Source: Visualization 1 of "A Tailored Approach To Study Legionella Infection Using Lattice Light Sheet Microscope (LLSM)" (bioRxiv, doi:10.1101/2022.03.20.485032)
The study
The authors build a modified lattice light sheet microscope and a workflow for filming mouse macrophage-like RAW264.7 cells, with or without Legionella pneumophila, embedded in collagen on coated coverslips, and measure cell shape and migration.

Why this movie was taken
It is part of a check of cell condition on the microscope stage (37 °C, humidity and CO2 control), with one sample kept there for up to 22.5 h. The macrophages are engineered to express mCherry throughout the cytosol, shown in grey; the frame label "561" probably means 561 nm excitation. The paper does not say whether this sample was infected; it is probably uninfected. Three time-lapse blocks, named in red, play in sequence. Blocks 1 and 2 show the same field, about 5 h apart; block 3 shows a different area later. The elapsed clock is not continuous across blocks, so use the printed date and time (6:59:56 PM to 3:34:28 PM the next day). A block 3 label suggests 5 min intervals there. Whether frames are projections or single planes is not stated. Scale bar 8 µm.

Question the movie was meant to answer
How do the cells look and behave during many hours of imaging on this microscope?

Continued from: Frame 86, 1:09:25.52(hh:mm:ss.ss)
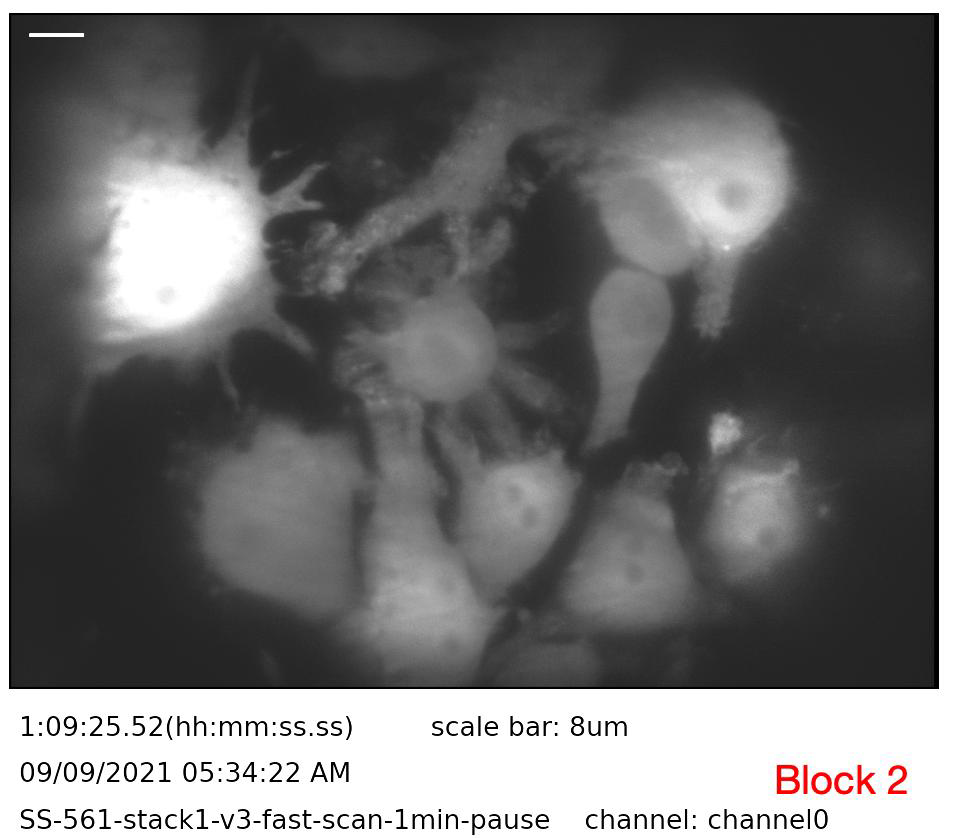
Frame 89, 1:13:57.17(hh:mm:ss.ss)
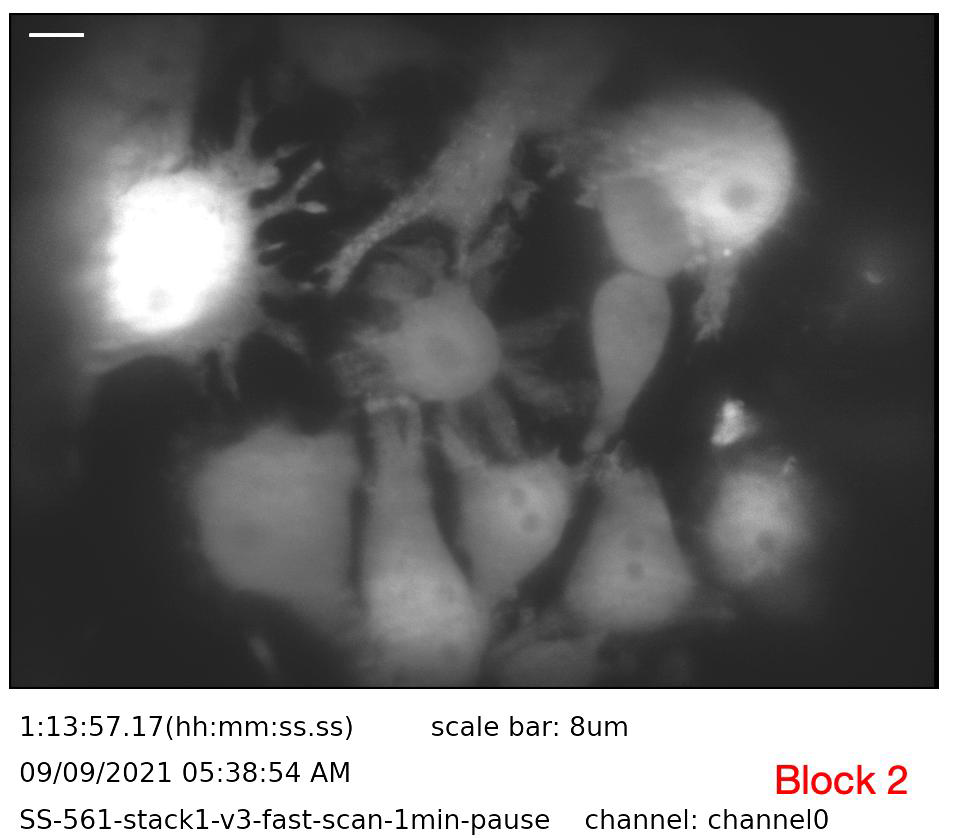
The granular process collapses its exploratory tip while keeping its foothold. Its ruffle, about 6 µm across, folds into a compact end by about 1:11, then tapers within 3 min into a forked tip 2–3 µm wide that hardly changes position. Meanwhile the process broadens farther back, so cytoplasm is probably draining from the tip as actin there disassembles and tension pulls against a remaining adhesion. A fine, beaded strand lies between this tip and the left-hand macrophage by the end; renewed contact is possible but unproven.

The left-hand macrophage contracts slightly more and its lower arms thin, but its forked arm persists and a small blunt lobe appears above it, so it has not simply stopped protruding.

The lower daughter's respreading pauses: its foot narrows without losing reach. The lower-right cell exchanges its ruffle for fine spikes that meet or overlap that foot, suggesting contact. The compact cell stays anchored. The isolated right-hand cell's clump persists and now looks more clearly separate, although a link out of focus remains possible.

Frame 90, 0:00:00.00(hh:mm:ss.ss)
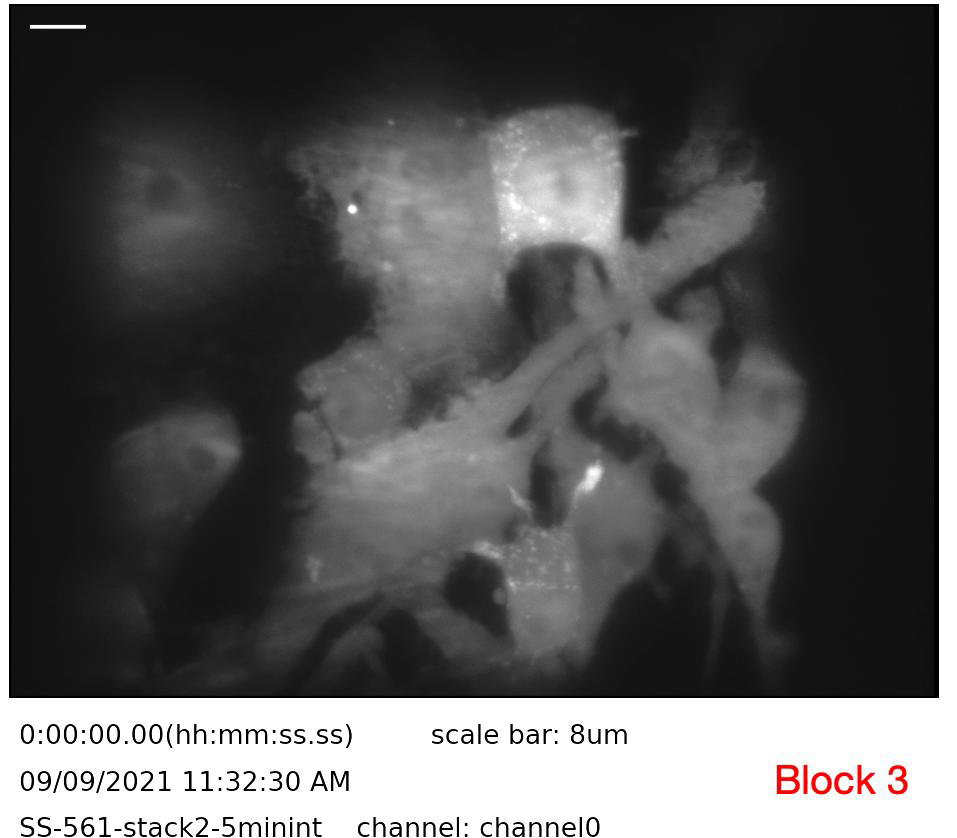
The macrophages here are a different population, filmed about 16.5 h after the first frame, so differences from the rosette cannot be read as changes in the same cells. Most look adherent, spread and protrusive, without widespread blebbing or fragmentation. They overlap in a crowded network, but local density or the choice of area could explain this without proliferation.

A broad central macrophage narrows into a long arm that seems to continue across its neighbours toward a blunt, fringed tip, although two overlapping cells could look the same. The brightest cell has a smooth, concave lower edge between two corners, as expected when actomyosin tension pulls between adhesions. Cells at lower right taper into thin tails, possibly trailing ends or retraction fibres.

Puncta cluster in the brightest cell, a lower cell and a smaller rounded cell, probably lysosomal mCherry; stress-related accumulation is possible but unproven. A very bright, irregular body among the processes could be debris or a cell fragment. Movement and division here remain to be seen.

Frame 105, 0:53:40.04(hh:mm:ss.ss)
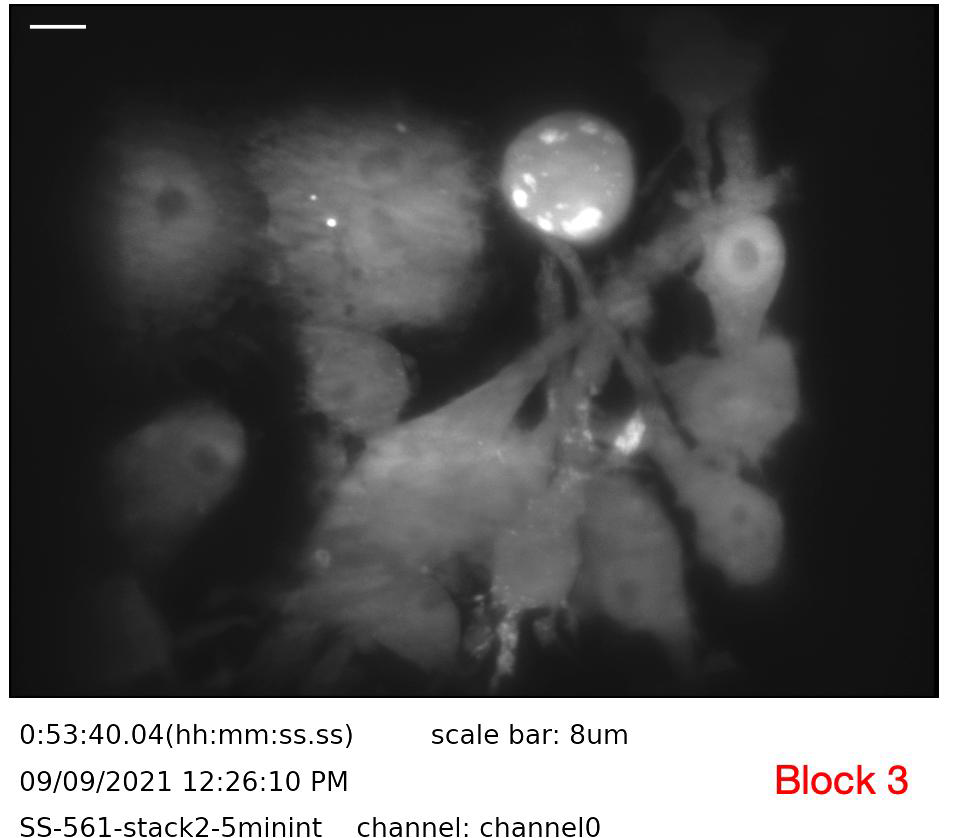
The brightest macrophage gives up its spread shape and rounds up, probably entering mitosis. By about 27 min its body has bulged into an arc, with one lower corner still anchored; by 32 min it is a smooth sphere about 18 µm across, as expected when adhesions release and cortical tension rises. Its nucleolus-like spot is lost as its puncta gather into larger peripheral clusters. A mitotic spindle could exclude lysosomes from the centre, but stress-related clustering before detachment remains possible. No division or blebbing is visible.

Once it has rounded, the broad neighbour to its left withdraws a lower extension, opening gaps by 43 min. Processes beneath the sphere thin to strands, though the central macrophage's long arm persists. At the right, a nucleated body appears under the arm's tip by 54 min, probably a neighbour moving up a process it had placed there.

The lower cell's puncta now trail as beaded strands beyond its body, so some may be shed fragments or material on retraction fibres rather than lysosomes, as I first suggested.

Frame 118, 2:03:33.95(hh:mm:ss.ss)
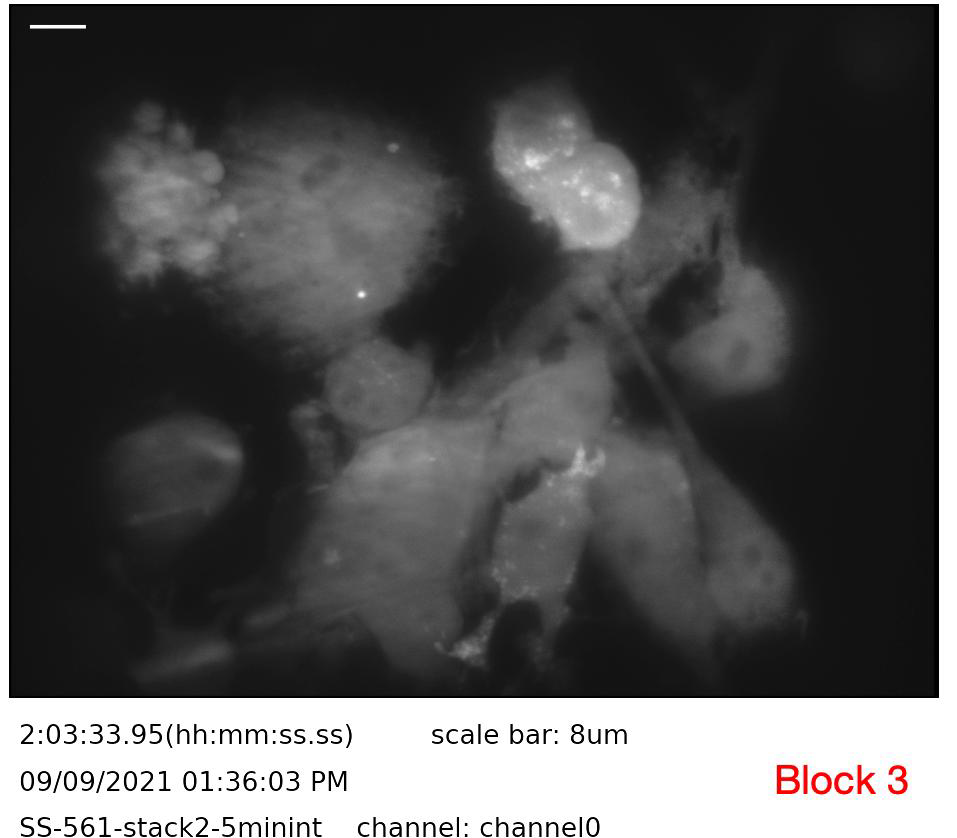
The brightest macrophage divides, settling its rounding as mitotic and arguing against stress-related detachment. It stays spherical through 1:26, is slightly oval by 1:42 and deeply furrowed at 1:47, roughly 75 min after full rounding; two daughters lie apart at a sharp cleft by 1:53. Its few large punctate clusters become smaller groups in both daughters, consistent with lysosomes being shared out. Both daughters then roughen at their edges, probably beginning to spread, though abscission is unresolved.

The far-left macrophage is probably dying. It pulls in by about 1:04, leaving radial retraction fibres, and loses its nucleolus-like spot by 1:15; rounded blebs appear by 1:31 and cover it by 2:03. This suggests apoptosis, in which cleaved ROCK1 drives forceful contraction and blebbing in other cells (PMC8087448); retained mCherry argues against lysis so far. Mitotic blebbing remains possible, and one cell cannot establish light damage.

The lower punctate macrophage withdraws its upper process, and its beads gather in tufts at its ends. The irregular bright body breaks into streaks beside it and is no longer distinct by 1:53; uptake is unproven.

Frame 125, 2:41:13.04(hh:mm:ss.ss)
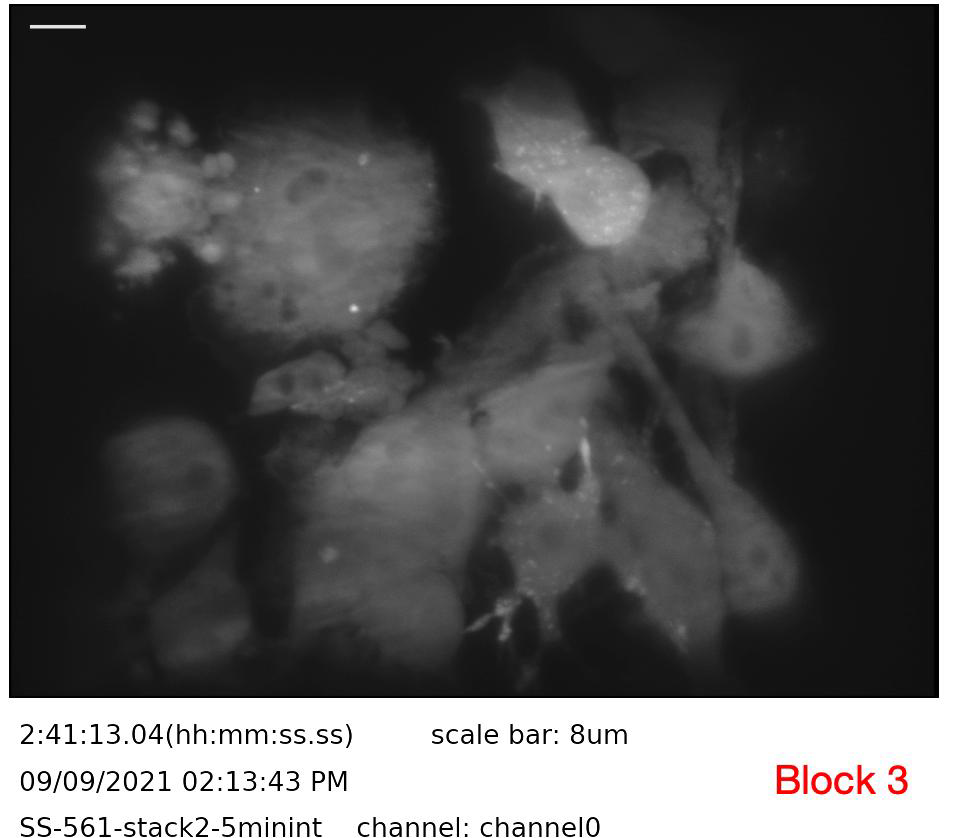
The mitotic daughters are returning to interphase, but not in step. Their punctate clusters disperse into finer spots, mostly by 2:20, when a dim round zone in the lower daughter suggests a reforming nucleus. The upper one flattens outward and gains a concave, spiked edge, probably anchored by new adhesions; the lower stays rounded. Abscission remains unresolved.

The far-left macrophage's blebs become more distinct and several look separate from a smaller dense body. This favours apoptotic fragmentation over mitotic blebbing, although fine connections may be unseen. Its broad neighbour touches these fragments without visible uptake. That neighbour gains round, mCherry-excluding compartments near its lower edge by 2:41, probably macropinosomes or other vacuoles.

The small round cell below it turns ragged by 2:20. By 2:36 to 2:41 a smooth, angular body with dark compartments abuts a punctate body edged with small round lobes; since the puncta stay in one of them, two overlapping cells fit better than one spreading or dividing. The lobes could be ruffles or early blebs. The lower punctate macrophage broadens, while its beaded tufts draw out along branched strands, supporting material on retraction fibres. About 19 h into filming, clear fragmentation is confined to one cell amid active neighbours.

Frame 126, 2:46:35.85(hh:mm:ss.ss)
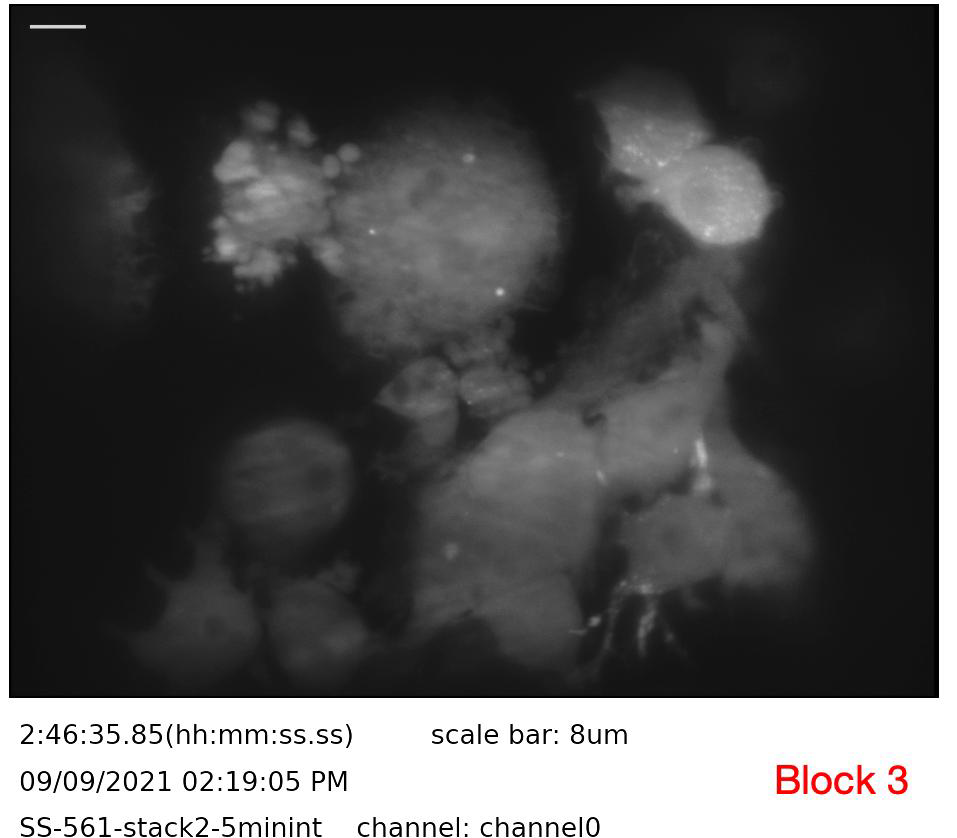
Most of the macrophages have not migrated: nearly the whole group is displaced together by about 17 µm within 5.4 min, so this is a stage or field shift. The right-hand nucleated macrophage, the long arm and the tissue-like overlap around them disappear at the same moment, probably by leaving the illuminated volume or focal plane, so their loss cannot be read as retraction or death. A spiky, spread cell comes into view at lower left for the same reason.

Relative to their neighbours, the daughters continue to leave mitosis. The lower one is still round, but its dim zone, about 6 µm wide, is clearer, supporting a reforming nucleus. A small ruffle lies where they meet; abscission remains unresolved.

The dying macrophage keeps its separate-looking blebs and its mCherry, fitting apoptosis without lysis, and no uptake is visible. Below the broad neighbour, the angular body has become rounder and a clear cleft separates it from the punctate one, whose small round lobes persist.

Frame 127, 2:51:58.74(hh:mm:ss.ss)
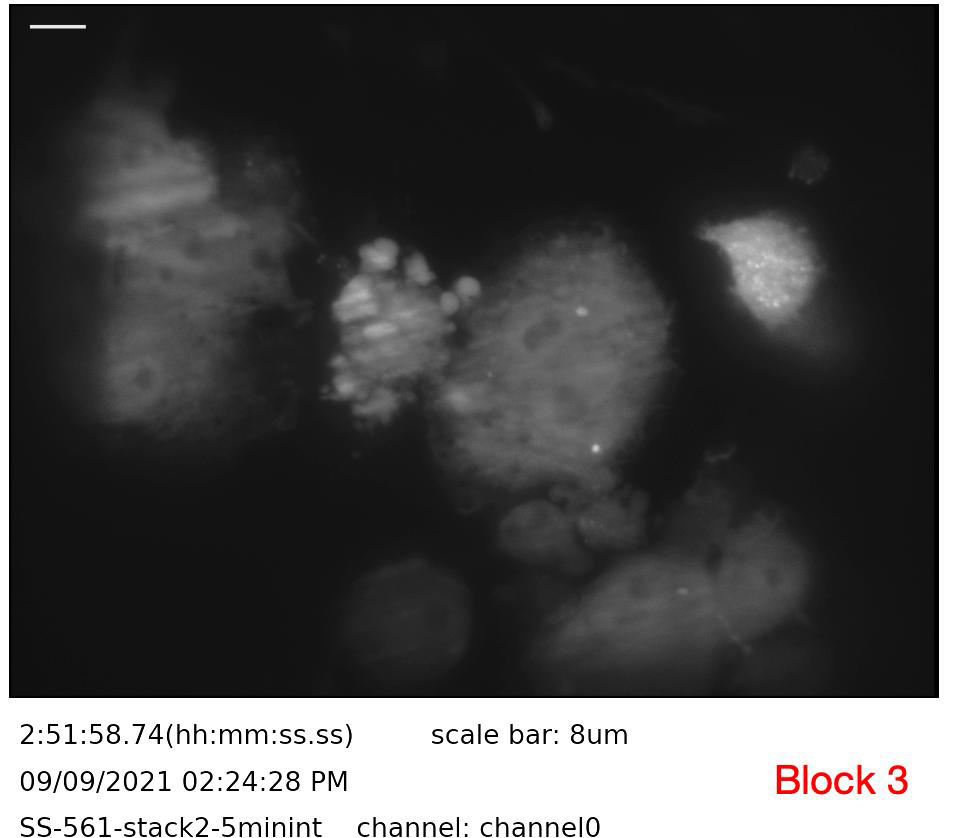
The group is displaced together again, by about 26 µm in 5.4 min, so this is another stage or field shift rather than migration. The lower daughter fades to a blur beside its sister and the beaded strands vanish; they have probably left the light sheet, so neither loss can be read as death or retraction. The upper daughter, now sharper, keeps its concave edge and pointed corner, as expected if adhesions still hold it under tension. Its many fine puncta fit lysosomes dispersed after mitosis.

The shift also exposes more of a large spread macrophage, or overlapping pair, on the far side of the dying cell. It has a round nucleolus-like spot, small dark compartments and a fringed edge, so intact, probably interphase cells lie right beside the death. The dying cell's blebs keep their arrangement and mCherry, without visible lysis or uptake.

In the broad neighbour, two bright puncta move the same way, by about 3–4 µm relative to the dying cell, and the cell's lower part shifts with them. The cell has therefore probably deformed or been cut at a new level; organelle transport is not needed to explain it.

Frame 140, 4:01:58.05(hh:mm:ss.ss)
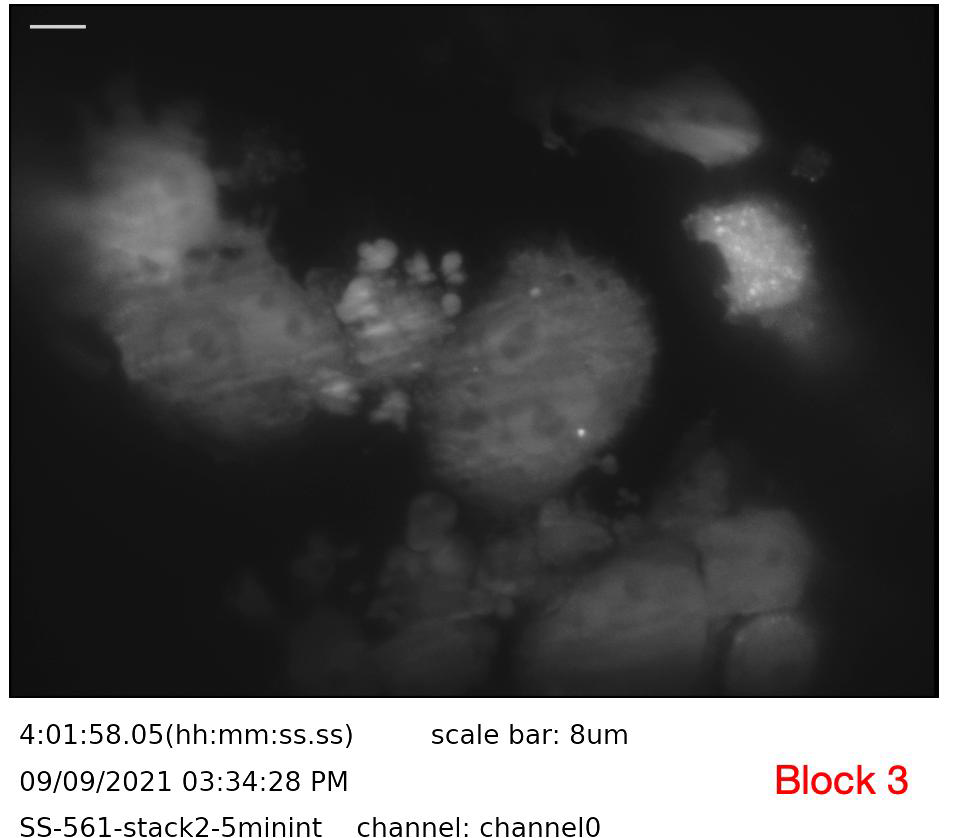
The lower of the two overlapping macrophages at left crawls onto the dying cell, perhaps beginning to clear it. With the field steady again, fine processes reach the blebs from about 3:13, a pointed protrusion touches them by 3:40, and the broad edge overlaps the near side by 4:02. Its nucleolus-like spot advances roughly 10 µm, so the body follows the front. In other systems, phosphatidylserine and "find-me" signals guide such uptake; here, chance crawling remains possible, and no enclosing cup is visible. Separate nucleolus-like spots now support two cells; the upper stays behind as a compact, spiked body.

The dying cell keeps its mCherry-filled blebs, arguing against complete lysis, while its body dims, perhaps from overlap. The upper daughter keeps its concave, anchored edge. A cell body appears above it by about 3:57 along a thin process brightening since about 3:35, suggesting migration, though a focus change could contribute.

Below the broad neighbour, a cell that was smooth and round at 2:57 turns ragged, trailing strands, by 3:13 and becomes knobbly with round lobes by 3:51; the punctate body nearby keeps its small lobes. Both resemble the far-left cell's decline, so further deaths are possible, but ruffling, division or overlap could look similar. After about 20.5 h, motility persists alongside one probable death and two doubtful cells.

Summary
RAW264.7 macrophages move by coupling actin-driven protrusion to adhesion and myosin contraction, and leave this cycle to divide. Actin, myosin and adhesions were not labelled, so their roles are inferred from mCherry-filled shape.

In block 1 (from 6:59 PM), one macrophage spread a lamella and its nucleus advanced about 20 µm by 1:11, while a compact neighbour stayed anchored. Three lower cells rounded up and probably divided between about 1:17 and 1:50, and neighbours made contact with the compact cell.

By block 2 (4:25 AM), more processes converged on a compact cell, probably the same one. A left-hand macrophage held its arm there, drew its body into it, formed probable macropinosomes, then let go and contracted by 1:09. Another rounded, cleaved at about 50–53 min and began respreading.

In block 3 (from 11:32 AM, a different area), a macrophage was round by 0:32, furrowed at 1:47 and formed two daughters by 1:53. Another pulled in by 1:04, showed blebs from 1:31 and was covered in them by 2:03, probably apoptotic. Field shifts around 2:46–2:52 removed several cells from view. By 4:02 a neighbour had crawled over the blebs' near side.

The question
The movie answers it partly. For more than 20 h on stage, most visible macrophages stayed adherent and protrusive. They crawled (block 1, 0:22–1:11), ruffled and probably took up fluid (block 2, 33–44 min), and divided (block 1, 1:17–1:50; block 2, 50–53 min; block 3, 1:47–1:53). This argues against severe, general light damage.

One cell probably died (block 3, 1:04 onward). An isolated cell became a cluster of lobes early (block 1, 2:23), and two cells turned lobed late (block 3, from about 2:36 and 3:13). These could be blebs, ruffles, divisions or focus changes, so stress, especially late on, cannot be excluded. Long unfilmed gaps, the change of area, field shifts, few cells and no unilluminated control prevent any measure of survival or motility over time. Infection status is also unconfirmed.

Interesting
1. Several macrophages held processes against one compact, anchored cell (block 1, about 1:55 onward, and block 2). It might secrete an attractant, offer adhesion or be under inspection; crowding is also possible. Convergence is clear, its cause uncertain. Track approach angles against randomised positions, then block candidate receptors such as CSF1R or C5aR1, and stain the cell for viability.

2. Mitosis may have been slower late on. From full rounding to two bodies took about 25 min in one block 1 cell and 33–38 min in another, and about half an hour passed from tail release to cleavage in block 2, but roughly 75 min from rounding to furrow in block 3. Strong 488 nm light prolongs mitosis in human RPE1 cells (PMC10620154); here 561 nm light, ordinary variation or the coarse start points could explain it. With four cells, confidence is low. Compare many divisions, with a chromatin marker, across light doses.

3. A living neighbour reached and overlapped the probably apoptotic cell (block 3, 3:13–4:02), possibly beginning efferocytosis. Contact is fairly convincing, uptake unproven. Use annexin V, a caspase reporter and a pH-sensitive dye, image volumes for an enclosing cup, and mask phosphatidylserine.

